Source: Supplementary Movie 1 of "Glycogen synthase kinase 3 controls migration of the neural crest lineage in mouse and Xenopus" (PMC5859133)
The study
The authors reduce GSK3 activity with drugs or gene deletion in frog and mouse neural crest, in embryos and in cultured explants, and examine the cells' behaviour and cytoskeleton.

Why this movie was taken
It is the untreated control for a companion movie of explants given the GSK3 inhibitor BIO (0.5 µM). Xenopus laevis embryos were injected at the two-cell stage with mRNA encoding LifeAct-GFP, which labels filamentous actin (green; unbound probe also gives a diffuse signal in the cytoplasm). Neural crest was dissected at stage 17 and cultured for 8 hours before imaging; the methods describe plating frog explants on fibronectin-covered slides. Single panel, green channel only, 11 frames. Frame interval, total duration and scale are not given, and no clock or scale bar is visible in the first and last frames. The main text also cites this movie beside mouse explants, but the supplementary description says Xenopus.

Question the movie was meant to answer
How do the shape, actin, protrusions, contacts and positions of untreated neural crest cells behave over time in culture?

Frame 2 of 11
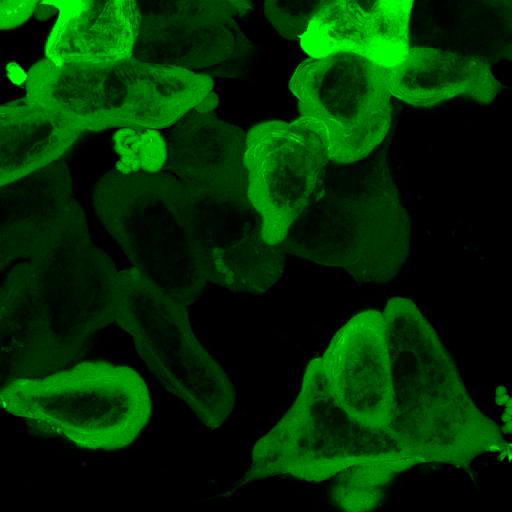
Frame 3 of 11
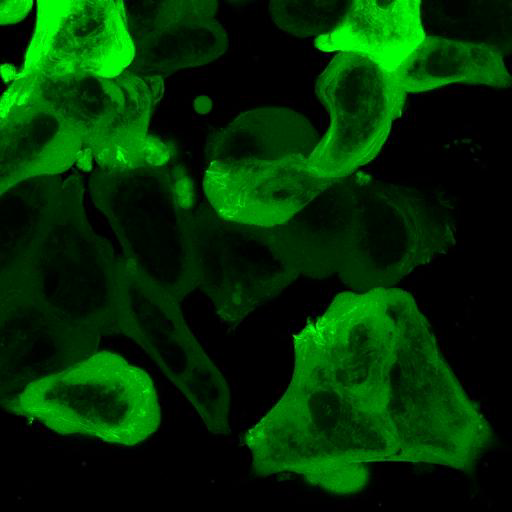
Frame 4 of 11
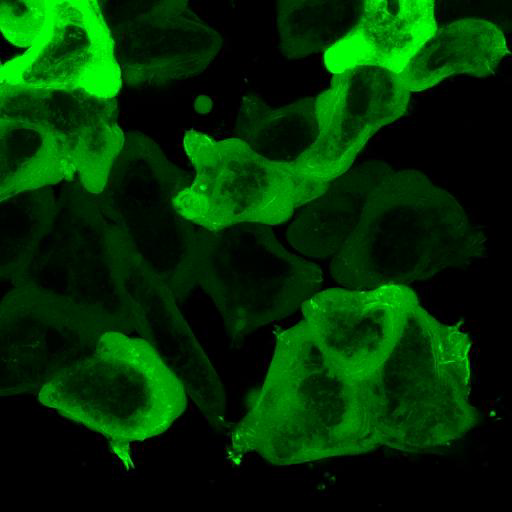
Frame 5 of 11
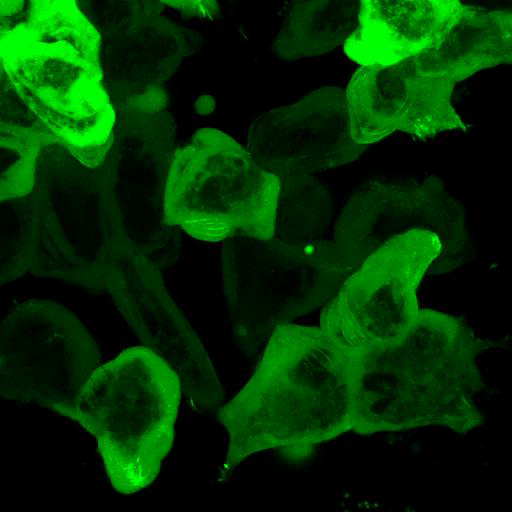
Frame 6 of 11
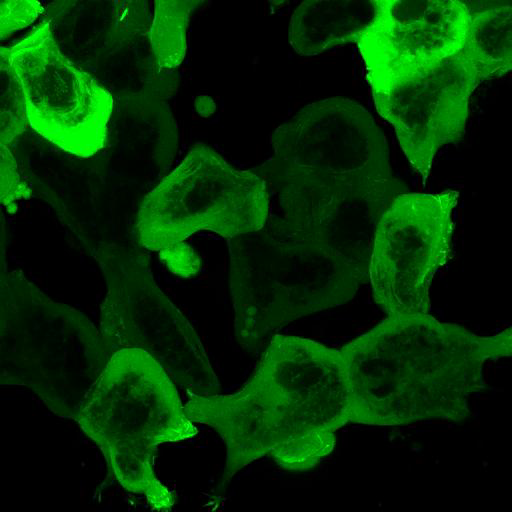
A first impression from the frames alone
The central cell may pick up a beaded body and later expel it as the round body seen from frame 6. Seen: in frame 3 a beaded body lies free, close to the central cell's leading edge. In frame 4 it is no longer visible as a free object. The cell's lower lobe covers nearly the same spot and contains a ring-like rounded structure and a bright dot. In frame 6 a granular, lobed body appears at the cell's edge and persists. Known: neural crest cells in other systems can engulf cell debris. Inference: the two lobes with a concave edge between them in frame 4 could be a phagocytic cup, and the later body could be cargo carried and released rather than a fragment pinched from this cell. This is an alternative the notes did not consider. Frame 5 shows no clear inclusion, and the cell may simply have crawled over the debris.

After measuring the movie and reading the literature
Debris uptake and release is not shown
In one frog neural crest cell in one movie, the cell covers part of the spot where a small glowing fragment lay and a larger body appears beside it two frames later, but nothing shows that the cell swallowed or released anything.

The tests that would show uptake and release cannot be run here: there is no z-stack, second label, phagosome or death marker, and the frames are too far apart. What follows concerns one candidate event in one cell of one movie.

Seen: in frame 3 a small beaded body lies ahead of the central cell, with a gap between. In frame 4 the cell has moved forward with two lobes. The lower lobe covers about half the place where the bead lay; the notch between the lobes lies off it. A faint ring and a bright dot sit in or beside that lobe. By frame 6 a lobed, bright body touches the cell, and in frame 7 it is a donut. A stationary bead shows that the stage did not drift.

The link fails on three counts. The ring is not distinctive: 33 of 912 hits score higher at its best scale, while the same method ranks the frame 7 donut first at its own scale. Frame 5, the step in between, shows no rounded inclusion. The later body carries 1.7 to 2.5 times the bead's signal, although one optical plane cannot settle mass. Debris also goes missing away from this cell: both neighbouring sites measured lost signal between frames 3 and 4. Those pieces touched other cells, so this shows only that loss is not peculiar to the central cell.

Some measurements go against my reading. The frame 4 lower lobe is brighter than the rest of the cell (176 against 157 and 116), a bead-sized blob peak lies at the bead's site, and the ring is in the top 4% at its best scale. Uptake of the bead is therefore kept at about 15%, and uptake followed by release as the frame 6 body at 5%.

Untested: where the later body came from. A bleb from this cell and unrelated debris are about equally likely. In Movie 2 a bright lobe is followed by a free round body (one example, drug-treated), which supports a bleb; the body's granular look and brightness support debris. In 3 of 5 frames from frame 7 to 11 a cell, inferred to be the same one, touches the body without taking it in.

The sequence was not seen in any of four other movies, but only one is frog with this probe. The source paper does not mention debris uptake in the passages searched, and the stills promised as Supplementary Figure 2E-H are missing from the published file. The nearest paper opened describes glia that enwrap dying cells and pass them on. Nothing new is demonstrated here.

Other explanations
A. Uptake then release of the same body (first reader), about 5%. For: timing; two-lobed front; brighter lower lobe with ring at half the bead's site. Against: no inclusion in frame 5; signal rises 1.7- to 2.5-fold; notch lies off the bead; nothing links frames 4 and 6.
B. Uptake of the bead with no link to the later body, about 10%. For: the same lobe evidence. Against: ring and dot are not unusual in this movie; the bead may be in another plane.
C. Bead covered, pushed or floated off, about 85%. For: bead slightly blurred; 2 of 2 neighbouring debris sites also lost signal. Against: the bead itself is not seen again.
D. Later body is a bleb of the central cell, about 40%. For: adjoining frame 5 lobe; Movie 2 example. Against: no neck being cut is seen; body is granular and brighter than the cell.
E. Later body is other debris, about 40%. For: granular, debris abundant. Against: not present nearby in frame 5.
F. The two lobes are ordinary protrusions. For: another cell, at top right, has a forked end in frames 9-10. Against: its lower lobe is the brighter of the two and lies on half the bead's site.
Later behaviour: in frames 7-11 a neighbouring cell, inferred to be the same one, clearly touches the body in 3 of 5 frames (8, 10, 11), with a bright ring at the contact in frame 8, and does not take it in. This is mild evidence against ready uptake; the body is larger than the bead.

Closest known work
Nearest paper opened: PMC10820749 (passages), zebrafish Müller glia that form phagocytic cups round dying cells and pass the cargo to microglia. Same: a non-professional phagocyte takes hold of a corpse that then leaves it. Differs: glia, death marker, three colours, dense sampling. Left as new here: nothing demonstrated; only an untested possibility in a frog neural crest cell.
PMC3430864 (opened): macrophages expel Candida in under 1% of cases. Same: uptake then release. Differs: professional phagocyte and live fungal cargo.
PMC3877381 (opened): Xenopus neural crest explants; protrusions collapse on contact and Xcad-11-depleted cells bleb. Same cell type; blebbing is reported there in depleted, not untreated, cells.
PMC5712531 (abstract only): engulfment by fibroblasts, endothelium and epithelium is long known.
PMC11683143 and PMC6962235 (opened): no neural crest passage at the searched words.
Neural crest engulfing dead cells in zebrafish (Zhu and colleagues, Cell 2019) is recalled from memory only; checks did not return it.

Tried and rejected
Stage drift: excluded by the stationary bead (its frame 1-2 values are overlapping cells). Repeated or spliced frames: no near-identical pair. Saturation: at most 0.7% of pixels at 255, bead max 168. Ring detection as proof of a phagosome: finds clear donuts but does not single out the frame 4 ring. Blob search in frame 5: lower lobe, edges and corners only. Mass tracking: disagrees 1.7- to 2.5-fold but cannot decide in one plane. Frame 5 lobe to frame 6 body signal match: dropped as evidence, since the box is arbitrary. Automatic debris census: mostly dim cell parts, used only for the static bead. Not possible: origin, depth, acidity or death of the body.

